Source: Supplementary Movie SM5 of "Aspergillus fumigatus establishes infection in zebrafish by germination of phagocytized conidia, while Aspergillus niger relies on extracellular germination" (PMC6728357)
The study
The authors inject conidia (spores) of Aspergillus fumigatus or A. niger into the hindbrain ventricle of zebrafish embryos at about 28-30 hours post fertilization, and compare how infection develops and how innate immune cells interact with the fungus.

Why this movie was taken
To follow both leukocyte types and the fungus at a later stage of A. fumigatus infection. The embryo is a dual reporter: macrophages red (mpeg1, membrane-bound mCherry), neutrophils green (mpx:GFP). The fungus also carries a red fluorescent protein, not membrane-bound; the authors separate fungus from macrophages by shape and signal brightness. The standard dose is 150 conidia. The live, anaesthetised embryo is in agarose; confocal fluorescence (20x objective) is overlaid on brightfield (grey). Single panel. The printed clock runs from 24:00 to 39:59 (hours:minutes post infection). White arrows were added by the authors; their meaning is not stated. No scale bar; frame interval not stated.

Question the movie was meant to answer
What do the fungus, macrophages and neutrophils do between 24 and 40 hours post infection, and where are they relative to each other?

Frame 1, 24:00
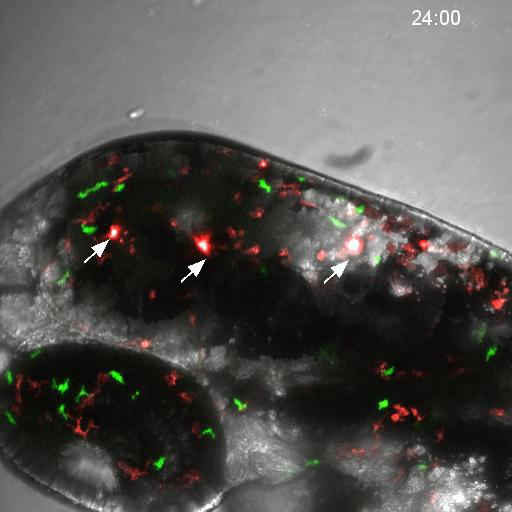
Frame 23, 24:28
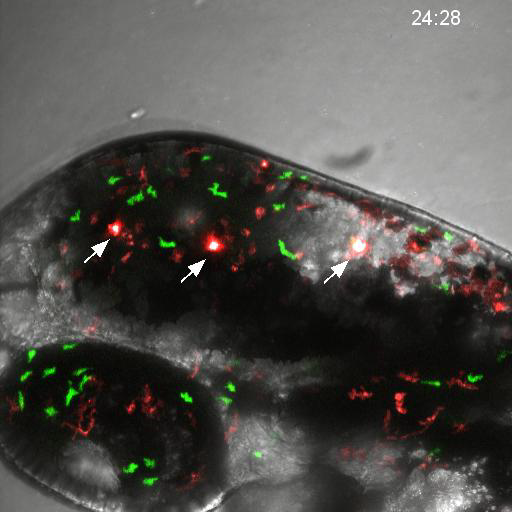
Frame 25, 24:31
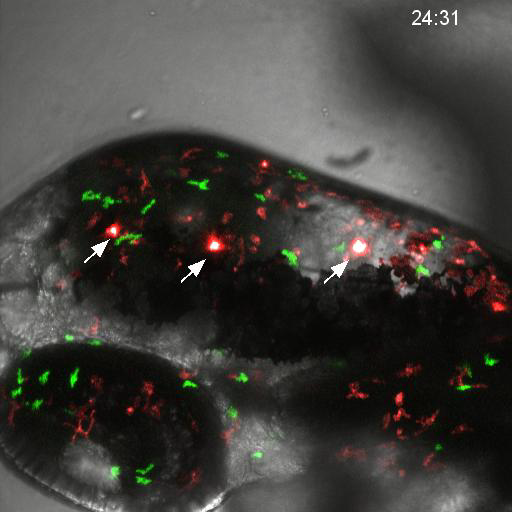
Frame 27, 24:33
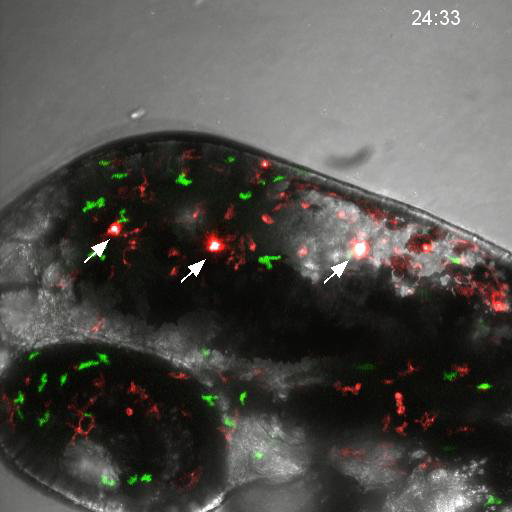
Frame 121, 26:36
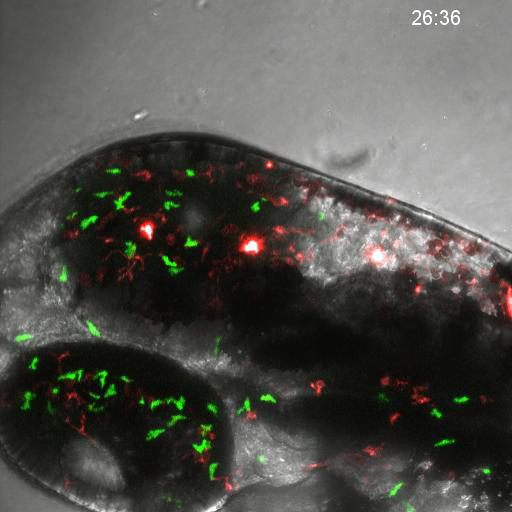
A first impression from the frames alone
Two separate spore clusters travel over hours on different paths and merge at the front of the hindbrain. Seen: the middle focus moves backward persistently for about nine hours, while the hindbrain focus moves back and ventrally, then reverses forward and dorsally. They touch by about 38:36 and merge by 38:54, whereas the brain landmark barely moves. Inference: macrophages probably carry the spores and pool them, perhaps as an early granuloma-like aggregate. Directed transport to a shared site would go beyond local containment.

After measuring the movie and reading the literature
Two fungal spore clumps move and meet
In one infected fish embryo, two bright clumps of fungal spores moved through the head on different paths for hours and ended up as what looks like one mass; macrophages probably carried them, but this movie cannot show that, or prove contact in depth.

Three things could not be tested and limit everything below: whether macrophages carry these foci (fungus and macrophages are both red and the foci saturated), whether the foci truly touch in depth (the display is flat), and whether macrophages are needed after 24 hours (no such movie exists in the paper's list).

What is seen, in one embryo, is that two of three bright fungal foci move. The middle one travels 115 pixels backward, with pauses, at almost constant height. The hindbrain one goes back and about 75 pixels ventrally, then returns forward and up. Their approach is uneven, but by about 38:50 they look like one mass at the front of the hindbrain region, and remain so to the end. I do not use the shrinking distance after contact, because the two tracking windows then overlap.

The brain is not still, as the first reader thought. Landmarks shift backward by 9 to 35 pixels, with some poor matches. Tissue can explain up to about a third of the middle focus's run, but not the other focus's reversal. That focus also dims ventrally, consistent with moving in depth. A small bright body joins the middle focus at frames 351-359; its donor is unknown.

The other movies give mixed support for macrophage carriage, all at earlier ages. Foci gather in three of four embryos with macrophages. SM8 is clearest: a mixed macrophage and spore cluster travels and collects others, foci falling from eight to three and spread from 82 to 28 pixels. In SM3 two labelled clusters close up, yet overall spread hardly changes. SM4 gathers, though its late values are inflated by growth. SM9 does not: count and largest share are unchanged and spread rises. In the single depleted embryo, SM12, spread stays 51-57 pixels and spores germinate; its late rise in largest share comes with a sixfold rise in area, so it reflects growth.

Much of this is expected. The source attributes early gathering to macrophages, and tight, dynamic macrophage clusters around this fungus over days are published. What remains is one late example of formed clusters travelling and apparently joining, which I did not find described in a limited search; Figures 2, 3, 6 and 7 were read only as legends. A guided journey to a shared site, or a granuloma, is not shown. The deciding test is separately coloured macrophages and fungus, tracked in depth beside labelled nuclei, with and without macrophages after 24 hours, in several embryos.

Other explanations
1. Tissue growth or drift: contributes up to about a third of the middle focus's travel; as sole cause about 3%, since the hindbrain focus reverses and other landmarks do not.
2. Overlap at different depths rather than merger: not excluded, about 20%. Against: the mass stays single to the end, across a stage move (frames 687-739). For: the hindbrain focus's brightness changes suggest it moves in depth. The falling late separation cannot be used against this rival.
3. Passive drift of clumps in ventricular fluid: about 6%. Against: one focus runs one way while the other reverses; SM12 spores keep their spread. Not directly tested.
4. Hyphal growth closes the last gap: the middle focus turns spiky and enlarges from about frame 551. Likely a part (about 30%); sole cause 2%, as compact bodies moved long before.
5. Identity swap of the hindbrain focus with small red bodies nearby (frames 145-189, 301-341): about 7%; continuous in checks.

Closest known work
Nearest opened: PMC6091969 (passages read): macrophages form tight, persistent, dynamic clusters around A. fumigatus in zebrafish hindbrain over 1-5 days, with germination inside. Same host, fungus and structure; passages read do not describe two clusters travelling and joining.
PMC6728357 (source, opened): early gathering of conidia into clusters, attributed to macrophages; does not report late travel or merger.
PMC5874920 (passages read): phagocyte clusters ('innate granulomas') around Mucor spores; different fungus, no merger in passages read.
PMC6308935 (review, passages read): summarises these clusters.
PMC6746390 (abstract only): conidia passed from neutrophils to macrophages; not cluster movement.
What is left as new: one embryo in which two already formed clusters travel and apparently join at 24-39 h.

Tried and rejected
Pale-spot tracking in a check (+103 px) had locked onto the bright focus; redone with red removed. The skin dot (+11 px) is surface only. 'Unloading' of the hindbrain focus into the middle one (frames 351-359): donor not supported. My earlier '4 of 4 movies repeat' was withdrawn: SM9 shows no net gathering in a check. My earlier use of the falling separation after contact was withdrawn: trackers overlap. Component counts at 643-667 not accepted as merger. SM12's late largest-share rise is growth and was not used as gathering. No micron speeds: no scale bar.

